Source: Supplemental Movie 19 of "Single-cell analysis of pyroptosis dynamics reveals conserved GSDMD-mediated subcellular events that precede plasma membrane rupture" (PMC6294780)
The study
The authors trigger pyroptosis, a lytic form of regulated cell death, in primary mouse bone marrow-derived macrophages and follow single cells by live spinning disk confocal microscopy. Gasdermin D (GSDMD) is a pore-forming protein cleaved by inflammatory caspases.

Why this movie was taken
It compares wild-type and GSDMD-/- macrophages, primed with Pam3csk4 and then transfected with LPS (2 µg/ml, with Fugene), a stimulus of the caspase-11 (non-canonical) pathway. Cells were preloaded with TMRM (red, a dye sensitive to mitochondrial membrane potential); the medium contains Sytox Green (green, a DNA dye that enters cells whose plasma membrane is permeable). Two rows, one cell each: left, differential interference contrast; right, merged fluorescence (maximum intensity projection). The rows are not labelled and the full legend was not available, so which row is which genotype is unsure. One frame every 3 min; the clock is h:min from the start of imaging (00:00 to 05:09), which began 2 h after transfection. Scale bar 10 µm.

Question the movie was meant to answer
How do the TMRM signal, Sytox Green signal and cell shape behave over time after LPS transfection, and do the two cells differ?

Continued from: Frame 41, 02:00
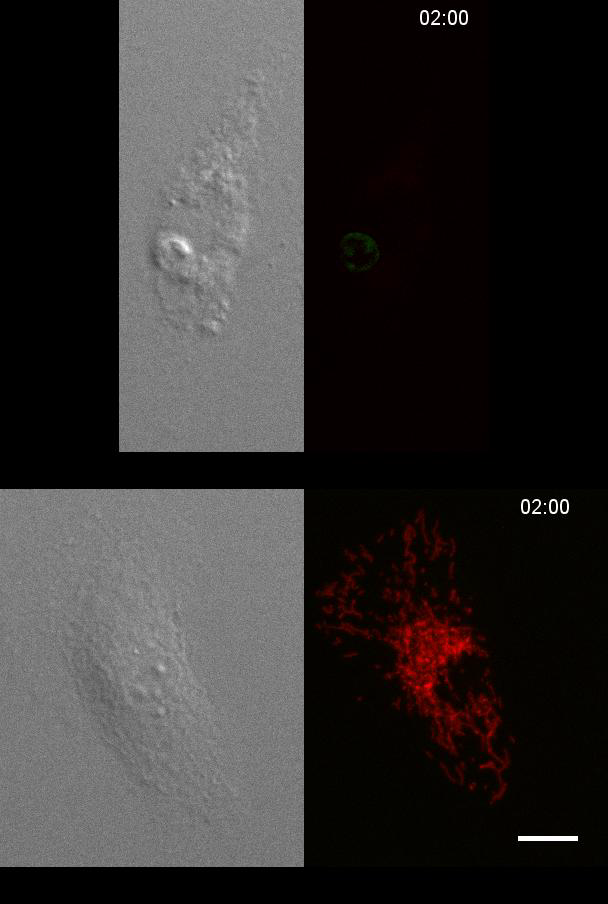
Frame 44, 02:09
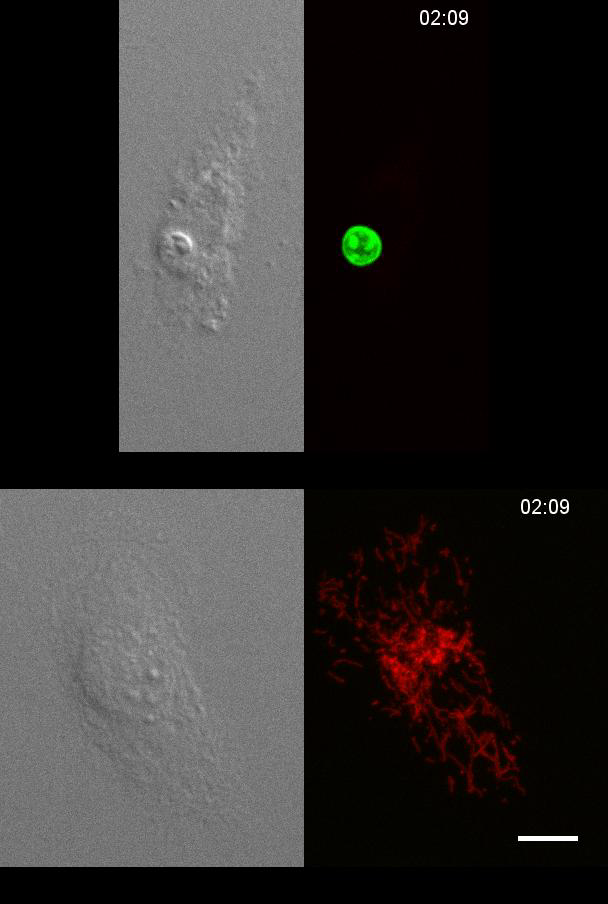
The first-row macrophage's membrane is now freely permeable: Sytox Green fills its nucleus progressively from 02:03 to 02:09 without fading back, with no sign that the breach reseals. The dye first outlined the rim and a few clumps; these intensify in place while the fainter interior fills, probably as more dye reaches DNA. The clumps are likely dense heterochromatin, including mouse chromocentres, and the dimmer gaps DNA-poor regions such as nucleoli. The pattern alone does not show death-induced condensation. The nucleus keeps its rounded shape, about 6.5 µm across, and does not fragment, unlike a typical late apoptotic nucleus.

The collapsed cytoplasm stays attached as a flat, granular remnant that keeps its relief in DIC. A very faint TMRM haze persists in it at a steady level, so most of the dye had already gone by 01:57 and what remains is probably bound without any potential.

The second-row macrophage remains Sytox-negative and TMRM-positive. Its mitochondria form longer filaments and loops in the process, perhaps through fusion, while one margin of its body steepens at 02:09, resembling its earlier reversible contractions.

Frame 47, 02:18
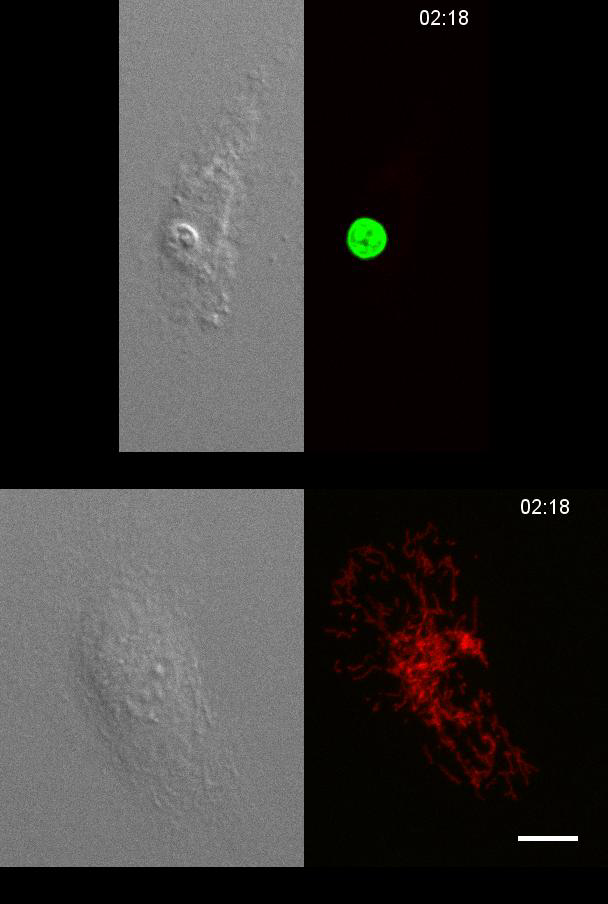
The first-row macrophage's breached membrane still admits Sytox Green, and the dye is filling the last dim parts of its nucleus. From 02:09 to 02:18 the broad dim areas shrink to a few small gaps while the nucleus stays about 6.5 µm wide, so more dye is probably binding within a stable volume. Most of those areas therefore either hold sparse DNA or have DNA above or below them that the projection adds in; the remaining gaps are the best candidates for nucleoli. The near-uniform signal is partly display saturation, which already covers about a third of the nucleus, so a binding plateau cannot be judged. The nucleus neither fragments nor visibly spills DNA, and the granular remnant stays attached without recovering TMRM.

The second-row macrophage relaxes again: the margin that steepened at 02:09 softens by 02:12, supporting another reversible contraction. Its TMRM-bright mitochondria close into a loop in the process at 02:12 and open it by 02:18, while some pack tightly beside the nucleus, probably through microtubule transport. Its nucleus still excludes Sytox Green, over four hours after transfection.

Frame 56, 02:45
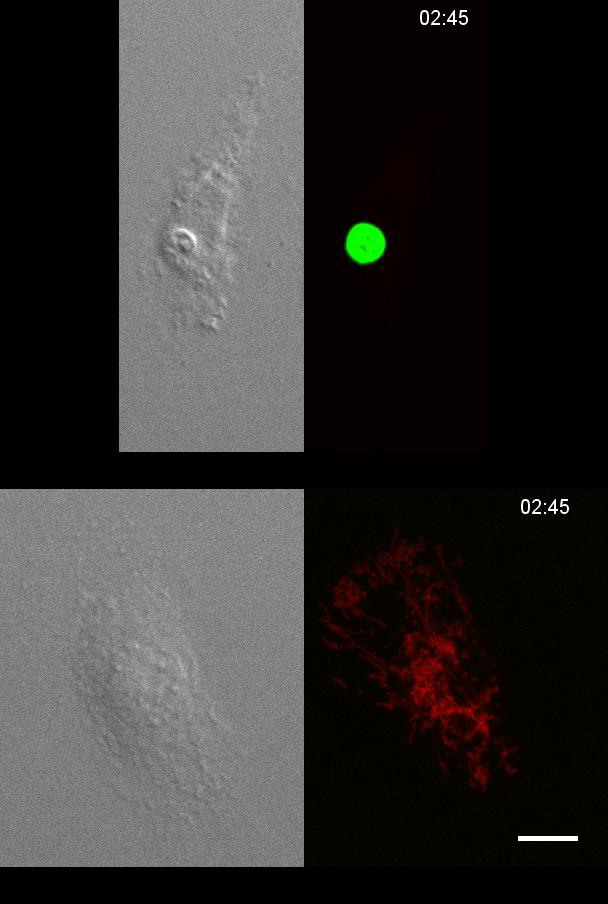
The second-row macrophage stays alive and spread while its TMRM signal falls by about a quarter, nearly five hours after transfection. The loss is strongest in the perinuclear mass and slight in the peripheral filaments. Steady photobleaching fits poorly, because TMRM had risen over the first two hours of the same imaging, and the total now only returns to about its starting level. A mild fall in potential, redistribution of dye, or thinning of the crowded mass as mitochondria spread could each contribute. Unlike the first-row cell's rapid, blurring collapse, its mitochondria stay discrete and its nucleus excludes Sytox Green. The tight cluster beside its nucleus disperses by 02:24; by 02:45 long filaments reach the rim of the sheet, where others gather in a small knot, while those in the process join into a branched strand. Transport along microtubules, perhaps with fusion, would produce this.

The first-row nucleus continues filling slowly with Sytox Green, leaving only a few small gaps. Its size holds near 6.5 µm, and the attached remnant neither recovers TMRM nor respreads, consistent with irreversible lysis. The persistent contrast still favours, without proving, a wild-type first row.

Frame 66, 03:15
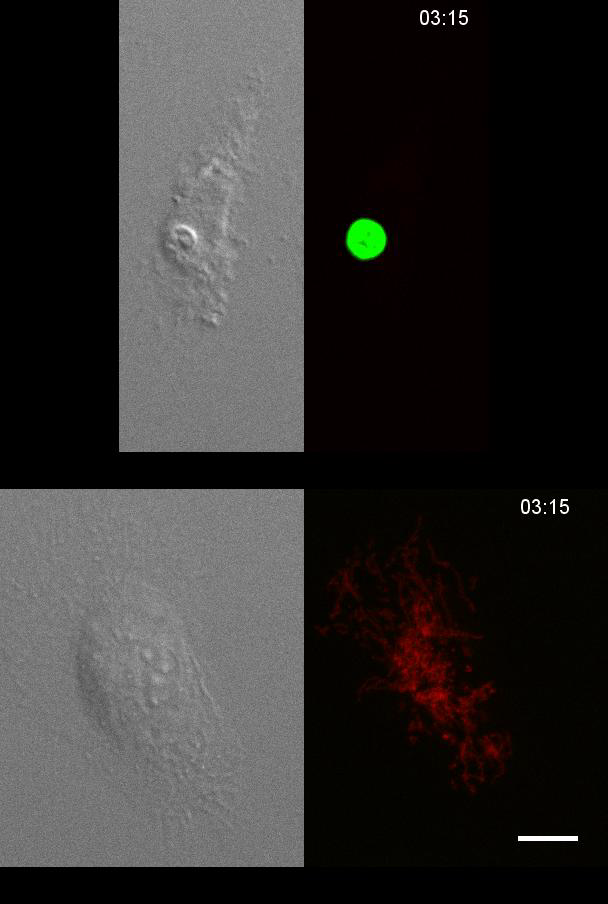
The second-row macrophage remains viable and motile more than five hours after transfection, remodelling its mitochondrial network while its nucleus excludes Sytox Green. Mitochondria that arced around the sheet's rim at 02:45 give way to finer filaments, many pointing outward from the centre by 03:15, while the perinuclear mass tightens and those in the process gather into a small loop. At 02:54 some also curve round the nucleus as a ring before dispersing. Microtubule transport, perhaps with fusion and fission, probably drives this. TMRM stays confined to discrete mitochondria and falls by only about a tenth more, levelling off after 03:06, which is unlike the collapse in the first-row cell. One body margin steepens from about 03:00, probably renewed cortical contraction. Several rounded bodies about 1 µm across become clearer in DIC. At 02:54 they lie inside the nuclear outline, in the space the mitochondria encircle, so they are probably nucleoli rather than vacuoles; there is no ballooning.

In the first-row nucleus, the small Sytox-poor gaps persist in place, so slow filling is no longer evident, strengthening their reading as DNA-poor regions, perhaps nucleoli. The corpse otherwise stays unchanged.

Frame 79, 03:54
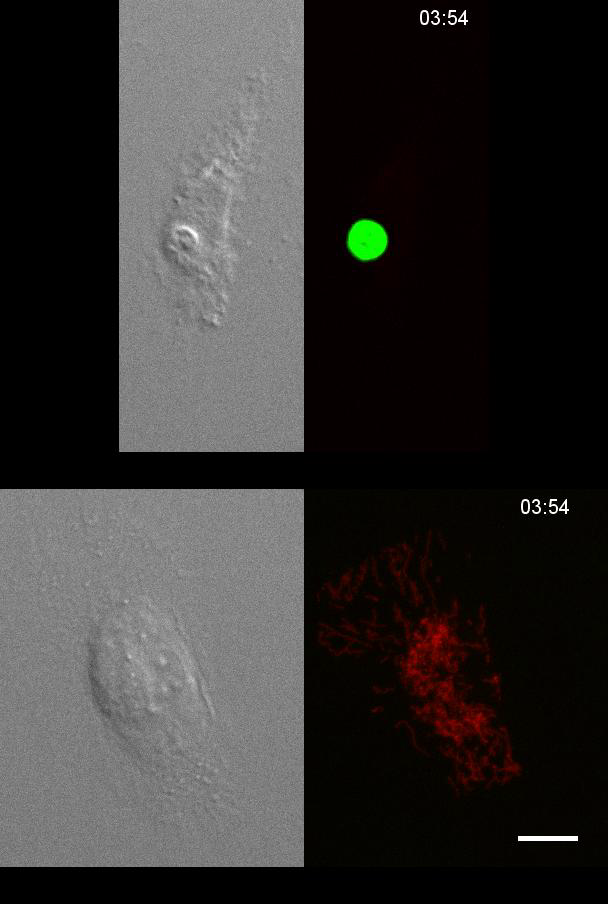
The second-row macrophage gathers its thick body into a compact dome while its mitochondria stay energised, nearly six hours after transfection. From about 03:36 the body shortens by several micrometres and its margins sharpen in DIC, but the thin sheet and process stay spread and still hold mitochondria. This resembles its earlier reversible contractions, so actomyosin tension fits better than pyroptotic rounding, and no balloon forms. The perinuclear mitochondria become a denser mass, set apart from those in the sheet, which curl into loops around 03:48 and appear as separate strands by 03:54. Transport and bending along microtubules would explain this, with fusion and fission possible. TMRM remains sharp and holds steady, and the nucleus excludes Sytox Green.

The first-row corpse holds its shape, but the Sytox-poor gaps in its nucleus shrink and grow fainter after 03:18. They had darkened slightly around 03:00 first, and more than half the nucleus is now saturated in the display, so a focus or display shift explains this as well as renewed filling. It says little about whether they are nucleoli.

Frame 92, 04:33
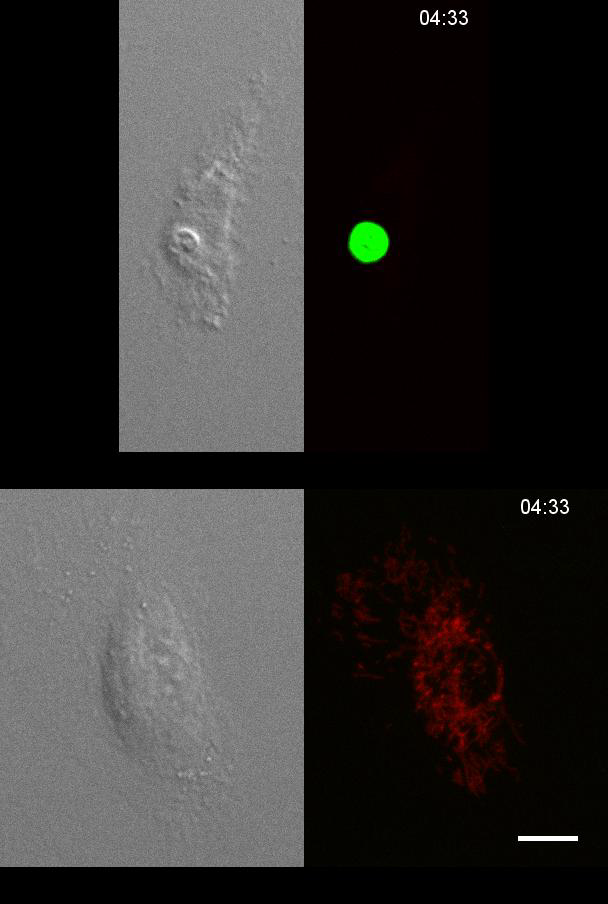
The second-row macrophage relaxes its compact dome while keeping energised mitochondria and a sealed membrane, about six and a half hours after transfection. Its margins soften between 04:12 and 04:33 and the body flattens, supporting another reversible contraction rather than pyroptotic rounding. From about 04:21 its mitochondria draw aside from an oval space beside the central mass, leaving a curved strand along its outer edge by 04:27 that persists at 04:33. The space is very probably the nucleus, uncovered as the body thins, since the rounded bodies that look like nucleoli in DIC lie within it, and it excludes Sytox Green. Mitochondria in the sheet change from long filaments at 04:12 to shorter, curled pieces by 04:27. This may be bending, reorientation or some fission; TMRM remains in discrete mitochondria, with at most slight further dimming. Small granules, perhaps vesicles, become clearer in the DIC periphery, though focus could contribute.

The first-row corpse is essentially unchanged. Two small Sytox-poor gaps persist in its nucleus and look slightly more distinct from about 04:18, a reversible change that fits focus or display variation and gives no evidence of continued filling.

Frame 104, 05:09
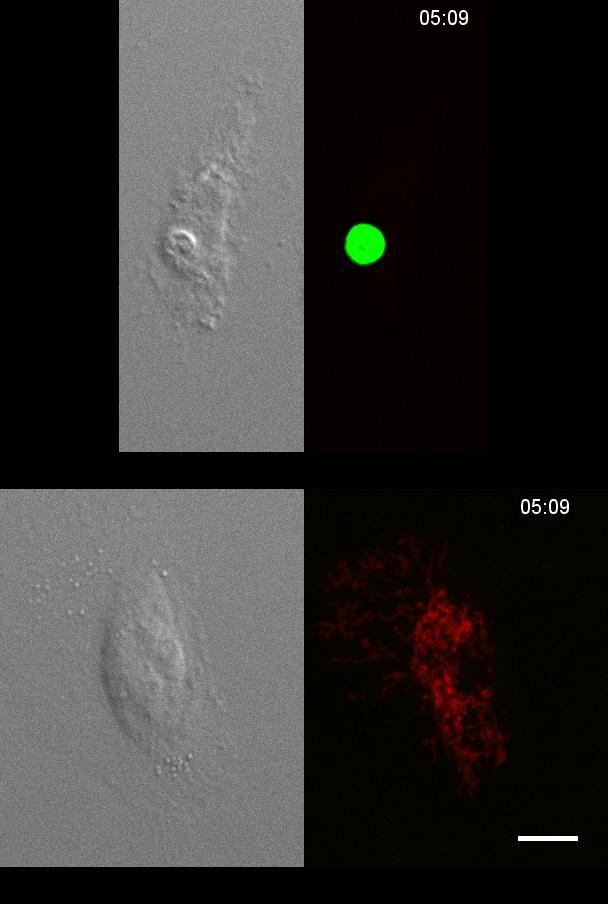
The second-row macrophage ends the recording alive, with energised mitochondria and a membrane closed to Sytox Green, just over seven hours after transfection. Its body contracts again, narrowing into a compact spindle with steeper margins by 05:03, probably through actomyosin tension, while the sheet stays spread. The strand bordering the presumed nucleus breaks up and the clear space narrows as mitochondria bunch beside it. Others extend into the sheet as long filaments, probably along microtubules. Its total TMRM signal is close to that at 00:00, so the decline after 02:18 never became a collapse. Small refractile granules, perhaps vesicles, grow clearer beyond both ends of the body.

The first-row corpse neither respreads nor regains TMRM. One Sytox-poor gap persists while the other fades, so complete filling remains uncertain.

The first cell thus contracted while beginning to lose TMRM, then admitted Sytox Green within about 20 minutes. The second contracted repeatedly without collapse of TMRM or dye entry. This fits wild type above and GSDMD-/- below, with mitochondrial collapse depending on GSDMD, as found in GSDMD-/- macrophages given another inflammasome trigger (PMC5682879). One cell each cannot exclude unequal LPS delivery.

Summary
Cytosolic LPS activates caspase-11, which cleaves GSDMD; the freed fragment forms plasma membrane pores that disturb ion balance and can lead to lysis (known from other work). Both macrophages began alive, with TMRM-bright mitochondria and Sytox-negative nuclei. The first-row cell stayed spread until 01:39. By 01:42, about 3 h 40 min after transfection, it had contracted into a steep-edged spindle and lost about a third of its TMRM. About a quarter remained at 01:51 and only a faint haze at 01:57, when the body slackened into flat, granular cytoplasm. Sytox Green appeared in the nucleus at 02:00 and largely filled it by 02:18, and the attached corpse never recovered. Pore-driven ion flux, with loss of both plasma membrane and mitochondrial potential, probably explains this course.

The second-row cell contracted and relaxed repeatedly; for example, it was contracted at 00:51 and relaxed by 01:42. Its mitochondria kept moving and stayed discrete. Its TMRM rose over the first two hours, fell by about a third between 02:10 and 03:10, then held near its starting total. That course does not fit steady bleaching, and its cause is unknown. Its nucleus excluded Sytox Green to 05:09, just over seven hours after transfection.

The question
The movie answers partly. The two cells clearly differ. In the dying cell, contraction and the first TMRM loss appear together (01:42), TMRM then falls to a haze as the cytoplasm collapses (01:57), and detectable Sytox Green entry follows (02:00), with no large balloon caught. Contraction and the onset of TMRM loss cannot be ordered at three-minute resolution. The other cell shows only reversible shape changes, retaining mitochondrial TMRM and excluding Sytox Green through 05:09. This fits wild type in the first row and GSDMD-/- in the second, and GSDMD-/- macrophages given another inflammasome trigger also keep TMRM and exclude a DNA dye (PMC5682879). But the rows are unlabelled and one cell each cannot exclude unequal LPS delivery. Nor can the order show that mitochondria fail first, because small pores may pass ions before Sytox entry is detectable, and TMRM also depends on plasma membrane potential. In that other study TMRM fell within a minute of entry of a smaller dye.

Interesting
1. The dying cell contracted abruptly in the same three minutes as its first TMRM loss. Early pores might admit calcium, activating myosin and depolarising the cell together. That they coincide is fairly sure, the cause uncertain, since the surviving cell also contracts, and a toxin-treated cell in the paper's other movies lost TMRM without such a contraction just beforehand. Faster calcium imaging, calcium-free medium and a myosin inhibitor would test it.

2. The surviving cell's mitochondria changed from granules and short rods (00:00) to long filaments (02:18), many still present at 05:09. Fusion could be a stress response, or flattening and transport could align them. I am fairly confident of the change, not of fusion. Photoactivated matrix GFP, DRP1 and mitofusin perturbation, and untransfected controls would test it.

3. The dying nucleus became rounder and smaller, from an oval of roughly 8 by 11 µm in DIC to about 6.5 µm across, and Sytox Green marked its rim and clumps before the interior. Lost cytoskeletal tension or altered ions may shrink it and compact chromatin. Shrinkage in outline is fairly sure, loss of volume less so because the flat nucleus may simply have rounded up, and compaction is only a guess. Labelled histone and lamin with unsaturated three-dimensional imaging would test it.

